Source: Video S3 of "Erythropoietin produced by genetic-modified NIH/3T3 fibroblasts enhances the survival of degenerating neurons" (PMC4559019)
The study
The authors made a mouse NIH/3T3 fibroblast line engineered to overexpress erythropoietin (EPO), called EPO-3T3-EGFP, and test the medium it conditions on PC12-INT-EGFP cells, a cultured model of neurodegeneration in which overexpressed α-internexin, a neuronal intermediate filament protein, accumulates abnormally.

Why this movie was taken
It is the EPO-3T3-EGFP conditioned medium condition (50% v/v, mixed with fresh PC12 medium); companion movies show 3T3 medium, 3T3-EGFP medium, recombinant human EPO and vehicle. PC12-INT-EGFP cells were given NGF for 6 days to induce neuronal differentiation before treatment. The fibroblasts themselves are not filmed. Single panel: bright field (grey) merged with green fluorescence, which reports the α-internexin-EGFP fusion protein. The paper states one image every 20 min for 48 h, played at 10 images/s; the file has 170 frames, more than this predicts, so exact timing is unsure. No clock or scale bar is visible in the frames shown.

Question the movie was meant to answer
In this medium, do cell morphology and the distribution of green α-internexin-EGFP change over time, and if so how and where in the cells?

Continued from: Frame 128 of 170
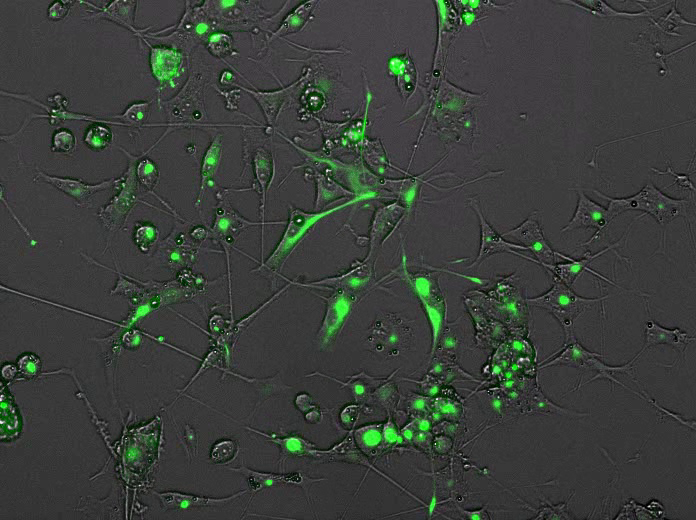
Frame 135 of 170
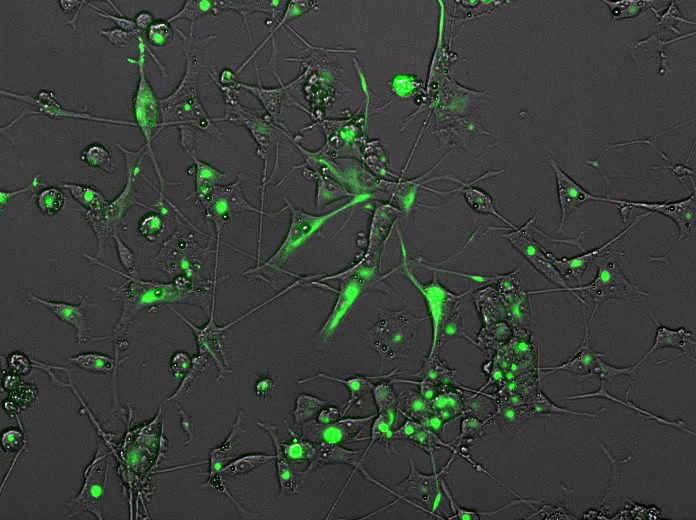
The large speckled upper-left cell shows rapid, reversible remodelling: it leaves its ragged-ball state by putting out a branched, α-internexin-bearing process, then becomes bipolar within a few frames. Its lower process keeps lengthening and thinning, with a bright tip and a dim shaft. The fusion protein therefore travels far from the soma, either transported along microtubules or carried outward at the advancing tip. The upper process is short and beaded.

Below the daughters, the stacked masses come to look like one wedge. Its rounded top still stands out, while its lower part draws down into a thin process and runs up toward the long upper neurite. Two overlapping cells, one compact and one stretched, fit better than fusion. In the cell beneath the band-bearing cell, the mass narrows into a rod. The spindle near the upper-left group does the reverse, shortening as its protein gathers into compact spots.

A large inclusion slides out through the lower clump, still round, so not every mass deforms. The two suspected daughters beside that clump flatten side by side, both dim, which favours division over death. The bright, lobed upper-central cell becomes a single ball, undivided. Most right-hand inclusions remain somatic.

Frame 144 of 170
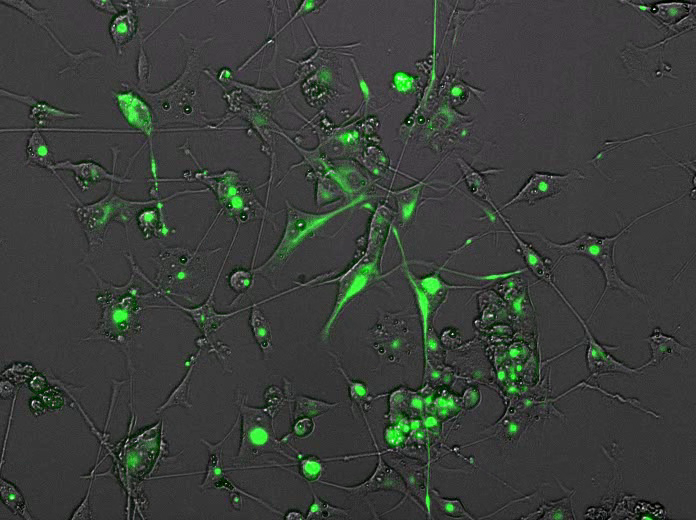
The same fusion protein now condenses in one cell and stretches in another. On the left, a cell with elongated α-internexin contracts into a ragged body and its signal gathers into one round mass. The large speckled cell withdraws its upper process and shortens late in the interval, brightening its soma, while its lower process keeps bright swellings along a thin shaft. Contraction probably concentrates the somatic protein; the swellings could be cargo in transit or stalled accumulations.

Below the daughters, a rounded mass separates from a narrow band running down the lower process. The band instead lines up with the long upper neurite, so the rounded mass and the band probably belong to two overlapping cells. The lower process may continue beneath the lower clump to a bright-tipped α-internexin strand, but crowding hides any connection, and the strand may belong to another cell. The sideways process's bright tip reaches the crowded column.

Two cells slide past each other beside the clump, one spreading and one rounding, yet their large inclusions stay round. A neighbour contracts into the clump as its inclusions become patchy, possibly from stress.

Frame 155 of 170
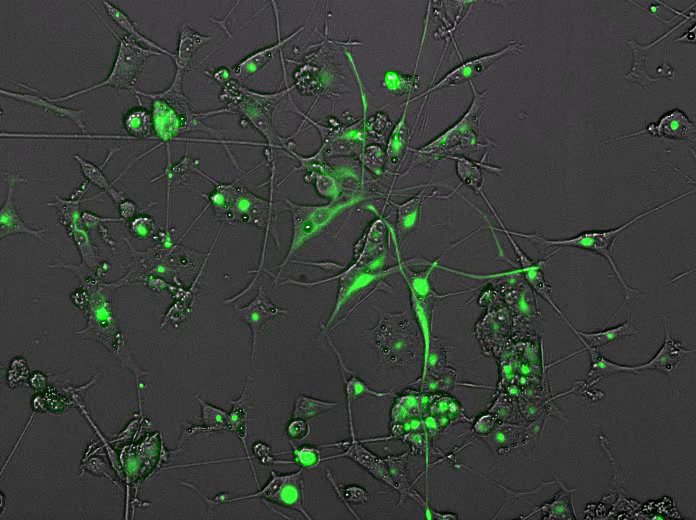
Α-Internexin again fills neurites in the central cells while emptying from one on the left. Below the earlier daughters, a bright band runs from the long upper neurite past the rounded mass and down the lower process to the clump, probably one stretched cell overlapped by its compact neighbour. The sideways process becomes bright along its shaft up to its tip beside the crowded column. Renewed filament transport fits, though thickening would also brighten it. Above, a short fluorescent spindle draws out into a long, α-internexin-lined strand.

The large speckled cell rounds against an arriving inclusion-bearing cell. Its lower process dims to isolated beads, leaving a bright terminal swelling, so protein was probably withdrawn or stranded rather than delivered steadily.

A dim left-hand cell rounds and becomes two bodies, one of which respreads as a spindle: probable division. Nearby, a cell with two inclusions rounds, then spreads with them apart; division is possible, but overlapping cells could look the same.

The lower clump compacts, keeping its inclusions, and the large round inclusion below moves intact. Redistribution remains local and reversible.

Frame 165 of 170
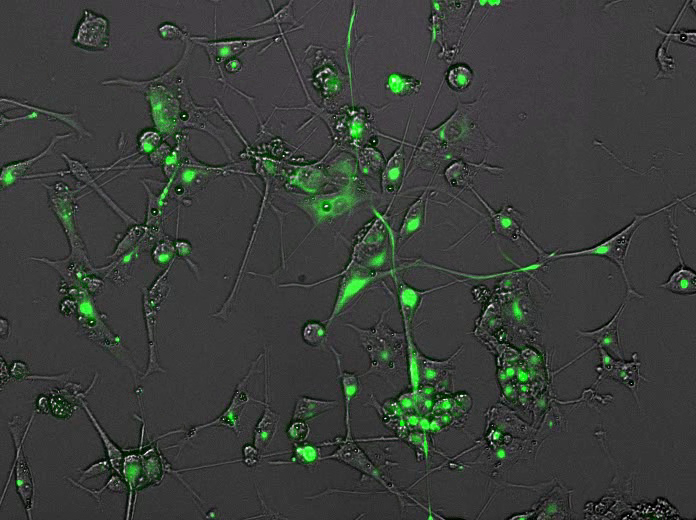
Below the earlier daughters, the compact mass and the band part company. The band shortens into a spindle-shaped swelling that slides down the lower process to the clump within about ten frames, leaving a thin, dim neck, while the rounded mass keeps its shape and follows only slightly. Dark droplets and a widened outline move with the swelling. That points to bulk movement, either the stretched cell's body translocating along its process or a large swelling sliding, rather than filament transport alone. The sideways process stays lit but is dimmer in its middle. On the left, the large speckled cell respreads and dims while the beads and terminal swelling of its lower process give way to a streak nearer the soma, as retraction would produce, though arriving cells overlap it.

The band-bearing cell pulls in its lower process, and its α-internexin becomes diffuse around the nucleus. The cell with two inclusions proves to be two cells, one round and one multipolar; division remains unproven.

A small cell in open substrate sends out a long process, then rounds and moves to the tip of the lower elongated central cell, and an upper-right cell also rounds. Both keep compact inclusions. The lower clump loosens with its inclusions intact.

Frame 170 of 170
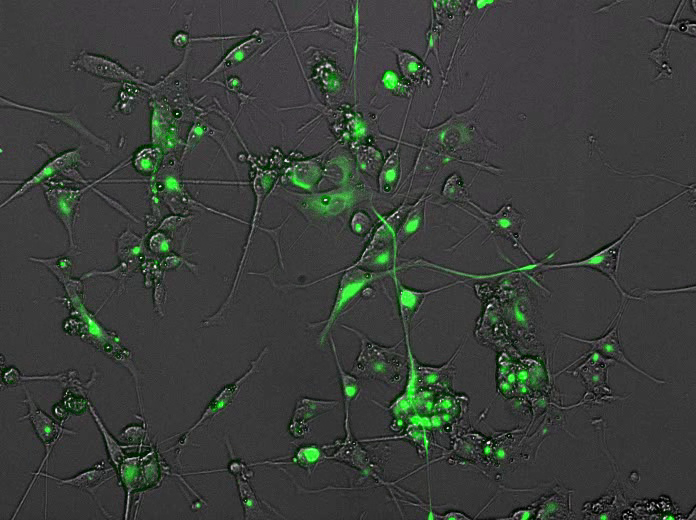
Below the earlier daughters, the sliding α-internexin swelling reaches the lower clump: it narrows as the protein gathers in a wedge against the clump, which tightens again. A translocating cell body or a sliding swelling still fits, but overlap with the clump hides its destination. The rounded mass stays above as a compact inclusion, and the sideways process remains lit to its tip.

On the left, a migrating cell draws its compact mass into a rod as it elongates, then partly regathers it, so this mass deforms reversibly. Beside the large speckled cell, a small cell slips out with its own inclusion and becomes a spindle, so part of the signal overlying the retracting streak was probably its own; the remaining strand breaks into beads. A nearly nonfluorescent upper-left cell rounds, contorts and appears as two bodies; one respreads as a spindle while the other stays granular. Division with one daughter failing, or blebbing, would fit.

The round upper-right cell respreads undivided. At the end, a few central cells have filled neurites, but most inclusions remain somatic. Attributing this to EPO needs the companion conditions.

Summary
In neurons, α-internexin assembles into filaments that travel along microtubules into neurites. Overexpressed in PC12 cells, it is known to accumulate massively late in NGF differentiation (PMC3428284). Here it starts mostly as compact somatic masses, with a perinuclear ring in one cell (frame 1). Times are approximate because 170 frames span 48 h or about 56 h.

The cells crawled, traded contacts and repeatedly extended and retracted neurites, mostly carrying their inclusions with them. One inclusion-bearing cell filled an upward neurite by frame 29 (8–9 h), which later dimmed. In the vacuolated cell, α-internexin spread along a lengthening process by frame 39 (11–13 h), then returned to the soma by frame 60 (17–20 h). Lower-cluster cells divided carrying compact inclusions (frames 24–34); the ring-bearing cell filled evenly and divided into two spindles (frames 44–47, 12–15 h). Below these daughters, a second neurite filled without soma movement by frame 75 (21–25 h) and emptied by frame 98 (27–32 h). From frame 119 (33–39 h), central cells formed long, α-internexin-lined bands and processes. Many cells still held compact inclusions at the end.

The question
Yes, both changed, but the movie answers only partly. Morphology changed throughout by migration, neurite extension and retraction, rounding, division and clumping. In some central cells, α-internexin moved from masses beside the nucleus into elongated bodies and neurites (frames 29, 39, 75, 90, 128 and 155), often reversibly. A few long filled processes remained at the end, but most inclusions stayed somatic. Total fluorescence stayed within about a fifth of its starting value, so no general clearance is evident, although bright masses saturate and cells enter and leave. The final descent of protein below the daughters (frames 156–170) may be a whole cell body moving, not neurite transport. In the vehicle movie, too, a cell fills long processes with bright swellings before it collapses, and the 3T3-medium movie starts with a filled neurite, so neurite filling as such is not unique to this medium. Crediting EPO needs counts across conditions and fields, and ideally EPO blockade.

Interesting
First, α-internexin may enter mitosis in two ways. A perinuclear ring and a crescent dispersed through the rounded cell within about one frame and went diffusely to the daughters (frames 43–47 and 101–107), whereas compact inclusions in the lower cluster stayed discrete and were split between daughters (frames 24–27 and 31–34). Ring and crescent are probably looser networks that mitotic phosphorylation can dissolve; in other cells vimentin is phosphorylated in mitosis (PMC3861614) and moves to the cortex (PMC6744490). I am confident of the ring and crescent cases, moderately so of the contrast: few cells, and one dividing cell lost a small spot (frames 126–128). A DNA reporter, phospho-α-internexin staining and CDK1 inhibition would test it.

Second, masses differed mechanically: several stretched into bands as cells elongated and regathered on contraction (frames 90, 110, 128), while others stayed round during migration (frames 119–144). They may be aligned filaments versus dense aggregates. I am confident of the behaviours, less so of the structures. FRAP and correlative electron microscopy could separate them.

Third, α-internexin gathered at neurite tips and in beads while shafts dimmed (frames 107–155), suggesting stalled transport, or stranding during retraction. Confidence is low to moderate because thickness affects brightness, and similar swellings appear with vehicle. Photoactivation, a volume marker and kinesin or dynein inhibition would distinguish these.

